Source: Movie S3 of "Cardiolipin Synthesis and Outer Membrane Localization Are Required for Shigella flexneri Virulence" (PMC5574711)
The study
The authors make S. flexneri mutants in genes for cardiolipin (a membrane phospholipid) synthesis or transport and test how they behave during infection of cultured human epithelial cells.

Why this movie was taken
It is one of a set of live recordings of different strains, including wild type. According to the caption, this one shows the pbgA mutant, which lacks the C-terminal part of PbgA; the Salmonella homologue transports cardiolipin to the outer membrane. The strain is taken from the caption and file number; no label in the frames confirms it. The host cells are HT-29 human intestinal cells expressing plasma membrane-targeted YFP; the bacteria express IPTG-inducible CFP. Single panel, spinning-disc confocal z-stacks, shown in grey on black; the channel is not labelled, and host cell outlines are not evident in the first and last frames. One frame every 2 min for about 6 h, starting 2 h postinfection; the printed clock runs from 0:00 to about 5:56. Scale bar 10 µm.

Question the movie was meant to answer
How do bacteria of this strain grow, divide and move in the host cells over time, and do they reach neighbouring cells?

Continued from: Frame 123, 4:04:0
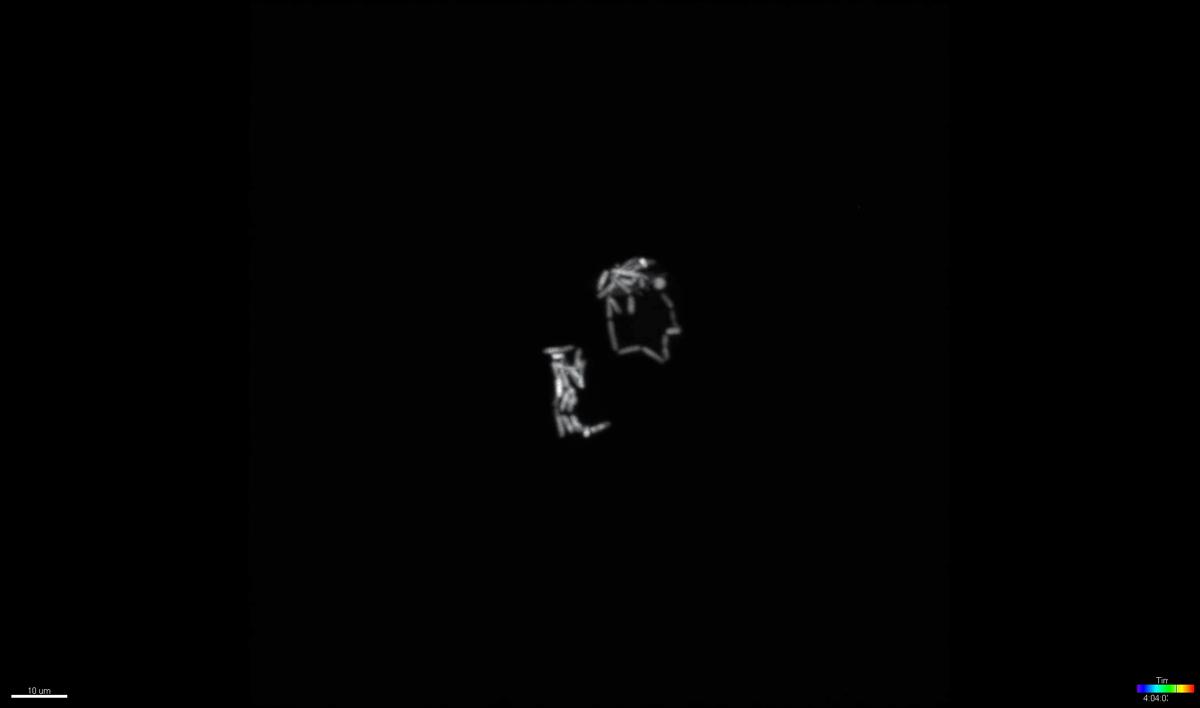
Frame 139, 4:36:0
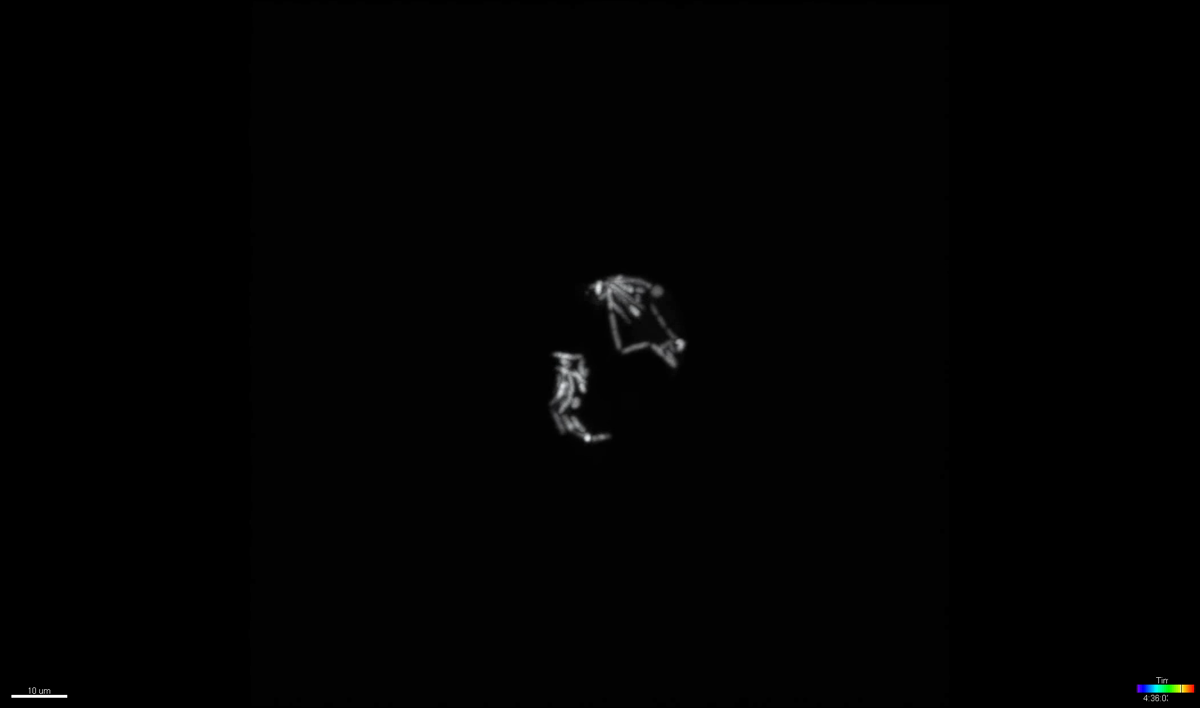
The mutant's ring is now being squeezed and folded more than extended. The upper microcolony moves about 3 µm toward the ring's base, mostly after 4:20, while the base barely moves, so the enclosed space narrows and the bowed outer side straightens. Because many bacteria move together, host-cell contraction or reshaping probably drives this. Their dense fan of aligned rods also suggests crowding. Dim specks appear at the fan's narrow end by 4:36; bacterial fragments or out-of-plane cells could explain them. The large round body at the fan's other end keeps its width but loses about a third of its CFP, as a rounded, leaking bacterium might.

The ring's outward-pointing rod does not elongate away. It hooks and brightens while neighbouring links fold into a small triangle, favouring the kinked-link explanation over an early protrusion.

The lower microcolony bends into an arc with little change in length. After about 4:20 its bacteria begin to dim, by roughly a tenth on average, while the upper group does not, so the cause is local rather than bleaching. A round profile about 2 µm across, wider than a rod, emerges in its middle and may be another rounded cell. The far-end arm pivots without advancing, and its end pair keeps nearly the same length, so growth there is slow or has paused. Neither group seeds a separate focus.

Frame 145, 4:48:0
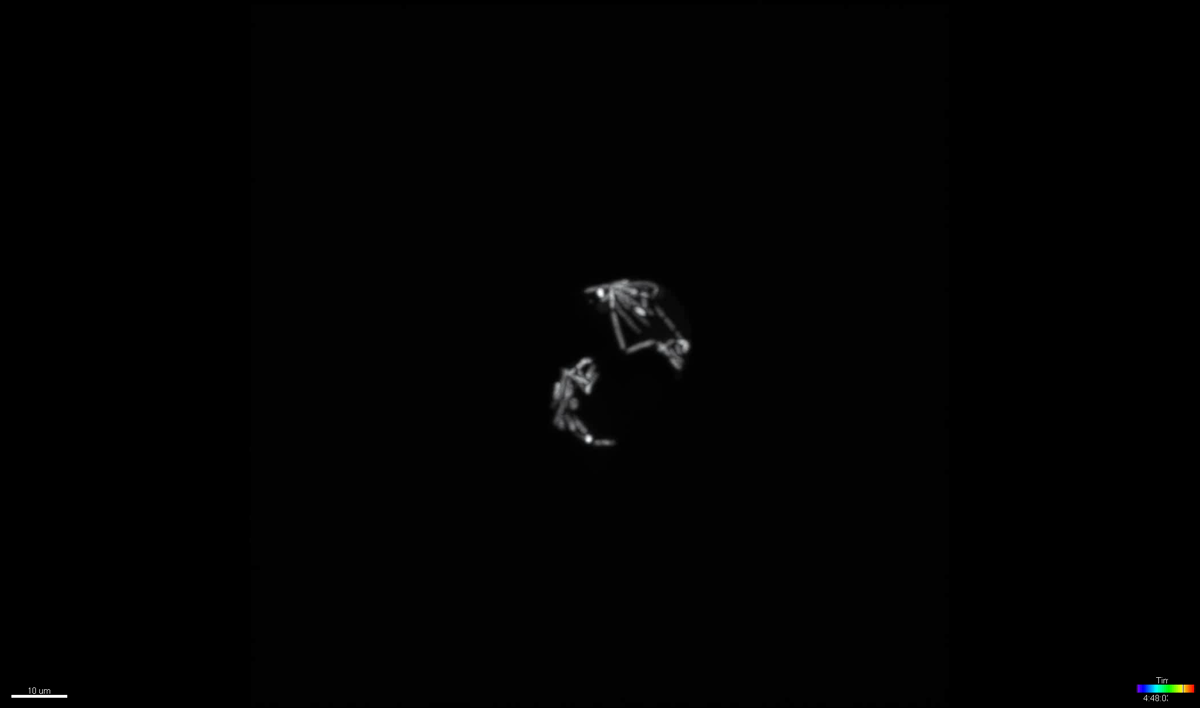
The mutant's lower microcolony folds at the end facing the ring, a passive rearrangement rather than departure of a motile rod. Its crosswise top rod foreshortens into a small hook between 4:36 and 4:40. The end then settles into an arch of short rods and leans about 2 µm toward the ring, while the group stays roughly 15 µm long. Rods tilting in depth as the host changes shape probably explain this. The whole lower group also keeps losing CFP, by about 15% on average in 12 min, while the upper group stays as bright. The far-end rod remains beside its bright, probably upright neighbour and barely advances.

The upper group and ring shift together by about 1 µm, so the squeezing has largely paused. The upper group's round body, twice a rod's width, fades where it stands from about 4:42 and is gone by 4:48. Loss of CFP by lysis fits better than an upright cell lying down, because no new rod takes its place.

The ring's outer corner curls into a loop as its outward rod shortens, further weakening the protrusion idea. The diffuse host signal now shows as a curved margin just outside the ring's outer side, so the ring lies within that cell. A faint rounded patch also appears on the open side of the lower arc, possibly a bleb of the lower host cell. No new focus forms.

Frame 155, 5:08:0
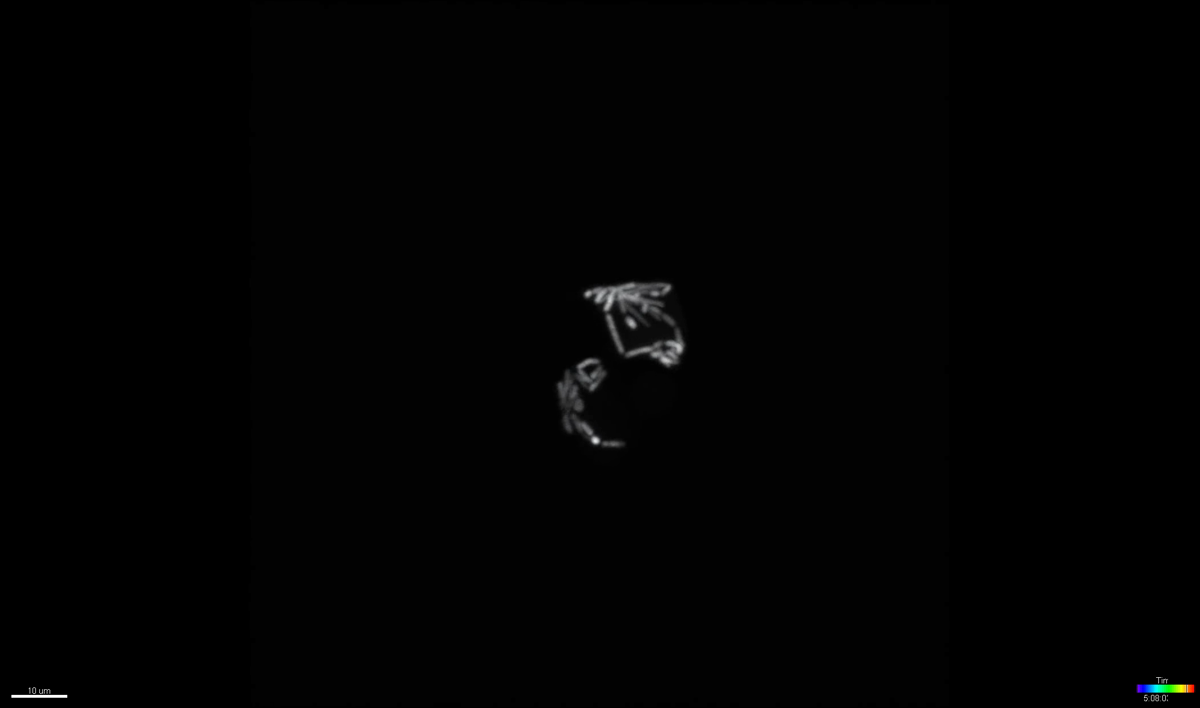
The mutant's bacteria are still being folded together rather than dispersing, with the clearest change at the lower microcolony's end nearest the ring. Its arch of short rods closes into a small loop, and by about 5:04 the rods linking it to the main column dim or tilt away, opening a gap. The loop stays within a few micrometres of its siblings, so the chain has probably kinked or come apart rather than released a motile bacterium. The far-end rod moves about 1.5 µm, but its bright neighbour moves almost as far, so the group is probably carried by the host cell.

The lower bacteria lose about a quarter of their average CFP while the upper group brightens slightly, so they are probably leaking or dying rather than bleaching. At the same time the diffuse signal in their concave side rises, and a separate faint sphere about 8 µm across rounds up beside it. These are most simply CFP in the host cytosol and a bleb forming from that cell.

In the upper group, the bright spot and dim specks at the fan's narrow end give way to splayed short rods by about 5:02, favouring tilted bacteria over fragments. The ring's outward rod folds back into a compact bundle, further evidence against a protrusion, while its straight inner side stays about 7 µm long, so growth there is slow at best. No distant focus appears.

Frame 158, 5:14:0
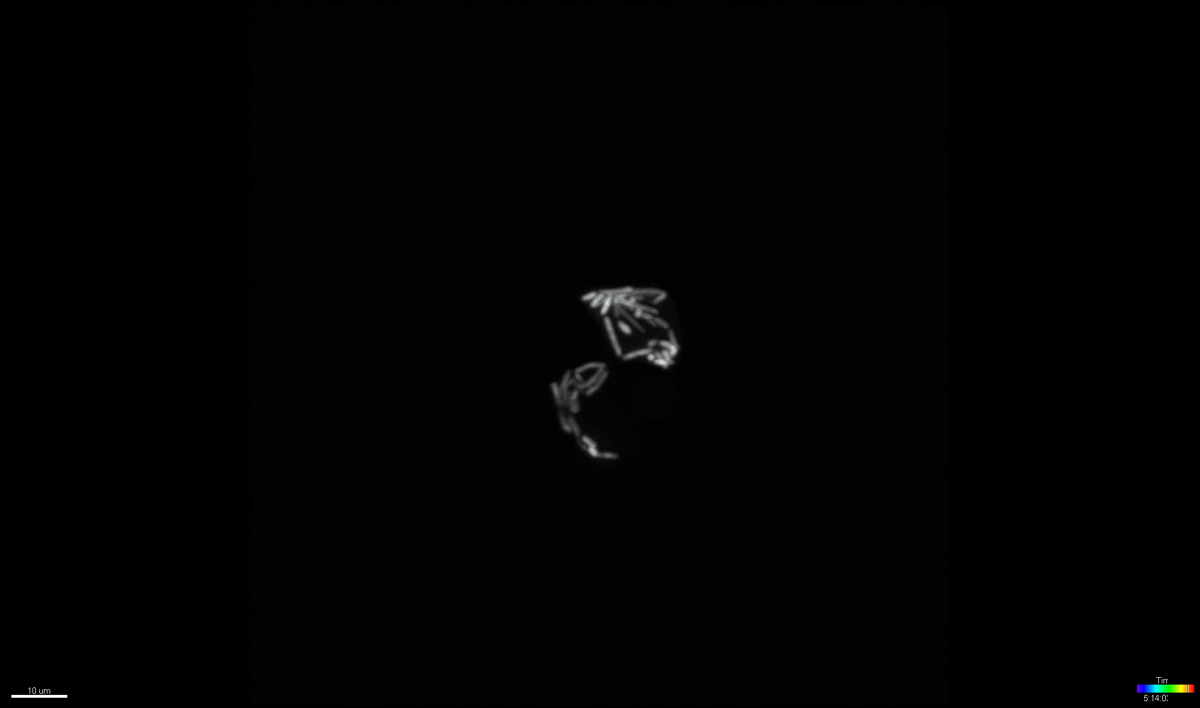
The mutant's lower microcolony is unfolding and stretching, probably because tilted bacteria are lying flatter as the host cell reshapes, rather than because any bacterium is swimming off on actin. The bright spot near its far end spreads into a short rod by 5:14, confirming a cell that had stood upright. As it comes down, the end rod is carried about 2 µm farther from the ring. That rod lies across the direction of travel and so moves sideways, whereas actin tails in other work push *Shigella* along its long axis.

The loop facing the ring opens into a longer shape, its outer rods appearing to lengthen by roughly a quarter in 6 min. This is too fast for growth alone and fits flattening. A dim profile now partly bridges the gap to the main column, which favours a kinked chain over the detachment I had allowed for.

The upper group and ring drift together by less than 1 µm, keeping their arrangement. No distant focus appears.

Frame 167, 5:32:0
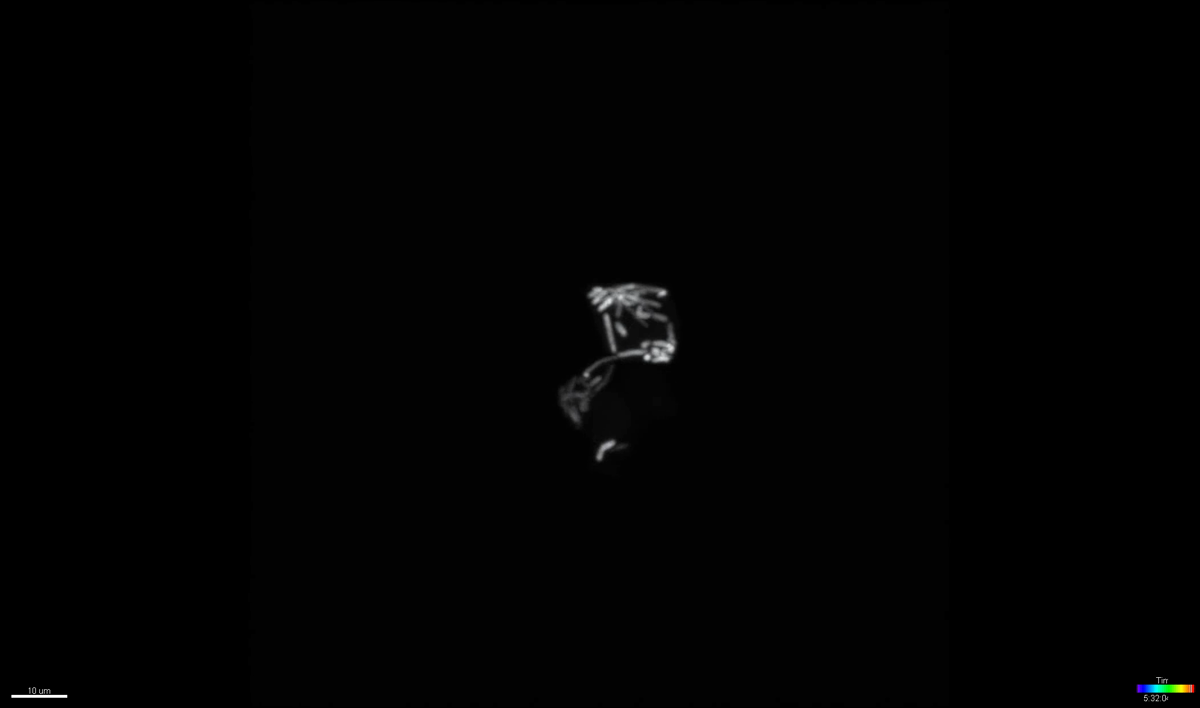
The mutant's two microcolonies now meet, but through reshaping rather than a motile run. The lower group's loop is drawn out toward the base of the ring, closing a gap of roughly 2–3 µm by about 5:28, until by 5:32 its outer rods appear to form a continuous arc with it. Host-cell movement and unbending of the chain probably bring them together. Until then each group had lain beside its own diffuse patch, with dark space between them, so two host cells pressed together, or rods overlapping in depth, fit better than one shared cytosol.

At the far end, the rods linking the tip to the main column fade by about 5:28, leaving a gap near 6 µm. The tip stays almost in place while its bright vertex opens into a bent pair pointing outward, so the chain has been interrupted, or its links have tilted or left the imaged depth, without the tip swimming away.

The lower column dims further as the diffuse signal on its concave side grows stronger, supporting CFP leaking from damaged bacteria into the host cytosol. The faint sphere beside it, probably a host bleb, swells to about 9–10 µm by 5:26 and then loses its round outline. No distant focus appears.

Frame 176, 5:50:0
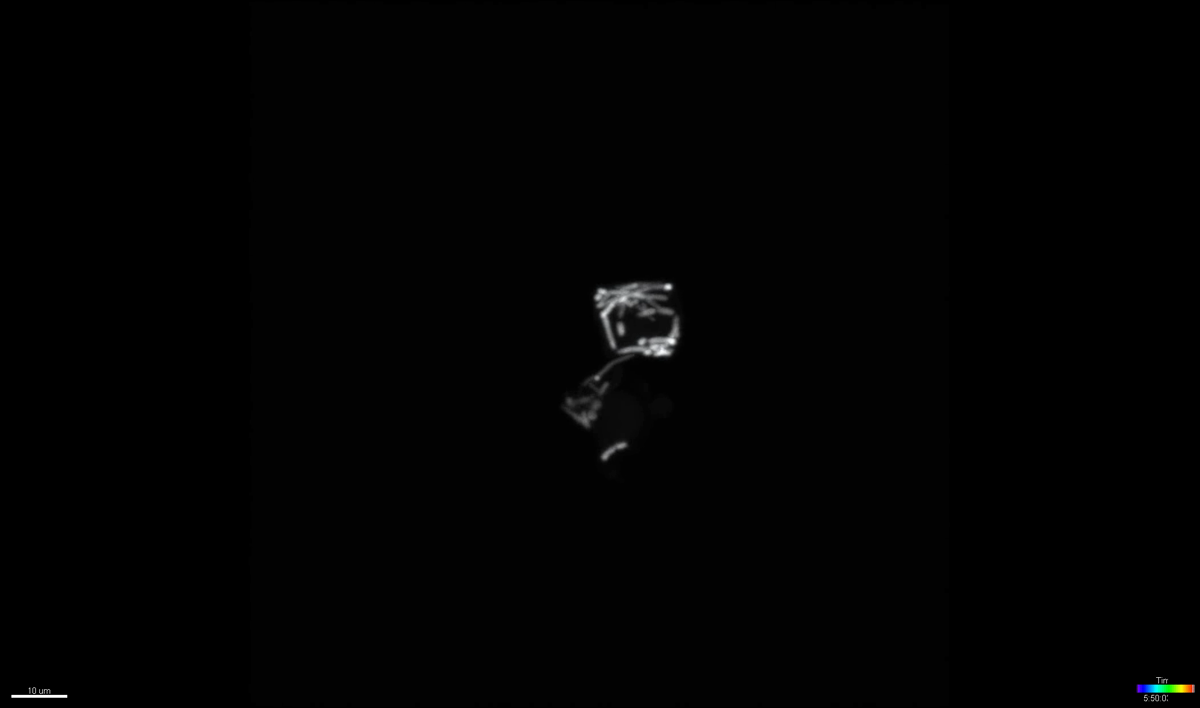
The host cell around the lower microcolony is blebbing and probably damaged, while the mutant's bacteria stay together. Between 5:32 and 5:36 the faint body beside it breaks up: a sphere about 10 µm across, without rods inside, appears roughly 10 µm farther off, moves on by 5:36 and has left by 5:40. A bleb that pinched off and floated away fits this best. A brighter body about 7–9 µm across persists against the lower column, and a smaller one of about 3 µm becomes distinct from about 5:40. CFP leaked from the dim lower bacteria probably makes them visible; host YFP bleed-through is less likely, since their interiors glow and the signal rose as those bacteria dimmed.

The lower rods splay into a triangular bundle, and one arm of their loop fades. The remaining link thins and by 5:50 lies alongside the ring's base, so the continuous arc I described was probably overlapping rods rather than a joined chain. The far tip's bent pair straightens almost in place as its dim neighbour disappears, again a pivot rather than propulsion.

The ring keeps its bright CFP, and its side strut closes up with the fan, so damage may be local. No distant focus forms.

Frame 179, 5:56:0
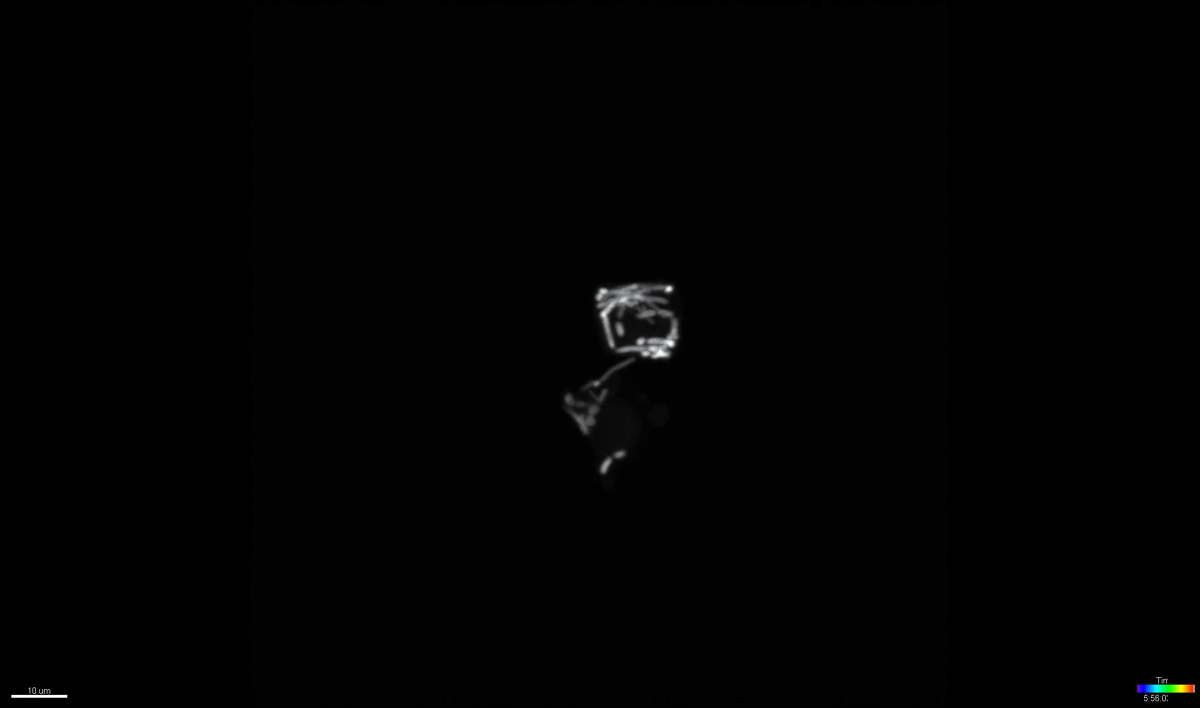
The lower host material and its bacteria shift together away from the ring, which stays put: the link and bundle by about 1 µm, the rounded bodies and far tip by roughly 1.5–2.5 µm. This shared motion suggests that the bodies are physically coupled to the lower bacteria, favouring host blebs or a damaged cell over unrelated debris. The link now ends just short of the ring's base, further evidence that the two groups were only touching or overlapping.

At the far tip, the gap between the two short rods widens as the outer one swings steeper, so sisters probably hinge apart after division; a brief actin push cannot be excluded.

Over nearly 6 h, the mutant has grown and divided without founding a distant focus, leaving two folded groups. In the study's wild-type movie, bacteria instead scatter into dozens of separate sites across some 90 µm in the same time. Defective actin motility would explain the contrast, but without visible actin or a membrane marker, neither that step nor entry into an adjacent cell can be settled.

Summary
Shigella flexneri grows in the host cytosol; in work on wild type, polar IcsA then builds actin tails that propel rods into neighbouring cells (PMC4786538). Here the bacteria, the pbgA mutant according to the caption, multiplied but stayed together. At 0:00 roughly a dozen or more CFP-expressing bacteria formed two clusters and a lone rod, which faded in place between 0:06 and 0:10, probably by lysis or by leaving the imaged depth. Both microcolonies enlarged until about 4:00, mostly as short rods beside or behind their sisters. From 1:40 the upper one extended a file, which lengthened by growth and division, buckled around 3:00–3:24 and curled nearly into a ring by 4:04, probably along the host's edge. After that the bacterial area stopped rising, and squeezing and folding dominated, probably through host-cell reshaping. From about 4:20 the lower group dimmed while the ring stayed bright, faint host blebs formed beside it, and one probably floated off at 5:34–5:36. The groups touched or overlapped from about 5:28, without a motile run.

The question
Partly. Growth and division are clear early: the projected area of bacteria doubles from 0:00 to 2:00, rises about 1.6-fold by 4:00, then stays flat. Overlap hides some growth, but an exposed side of the ring also stays about 7 µm long from 4:36 to 5:50, so growth probably slows. Movement is fairly clear: no sustained actin-like run appears, and the file's fastest advance, 1:40–1:54, is about 0.4 µm/min. The study's wild-type movie starts with only a few bacteria yet ends with dozens of separate sites over some 90 µm; here two groups remain within about 36 µm. The 2 min interval leaves brief motility possible. Entry into neighbours is not seen but not excluded. Faint diffuse signal lies around each group, with a dark gap between, suggesting two host cells infected from the start rather than spread. Without actin, a membrane marker or a complemented strain, the failing step, and whether pbgA causes it, stay open.

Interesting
First, sisters stay end to end as a chain that buckles and closes (2:38–4:04). Incomplete separation, surface adhesion or mere confinement could explain this. The diffuse signal, probably CFP in the host cytosol, fills the ring and ends close to it, so the chain probably lines the cell edge, though a nucleus inside is possible. Septin cages are an unlikely outline, since they wrap single bacteria at about 1 µm (PMC6299245). Membrane, DNA and septal dyes, and complemented and icsA mutants, would separate these.

Second, some bacteria lose CFP while others nearby keep it. A spot in the upper group collapses at 0:42–0:44, just before diffuse signal first appears there. A rod swells to a round body 2.2 µm across, twice a rod's width, and fades out by 4:48. In E. coli, losing this part of PbgA weakens the outer membrane and lowers its LPS content (PMC7240159), so fragile envelopes could be involved. The wild-type movie also gains a late glow around its bacteria, so glow alone does not prove lysis. A viability dye and a periplasmic reporter would test it.

Third, the lower bacteria lose about half their mean brightness from 4:20 to 5:32 as their host blebs. Host death may damage the bacteria, or bacterial lysis may trigger host death. The association is clear, the order of cause uncertain. Propidium iodide, a caspase reporter and separate CFP and YFP channels would test it.

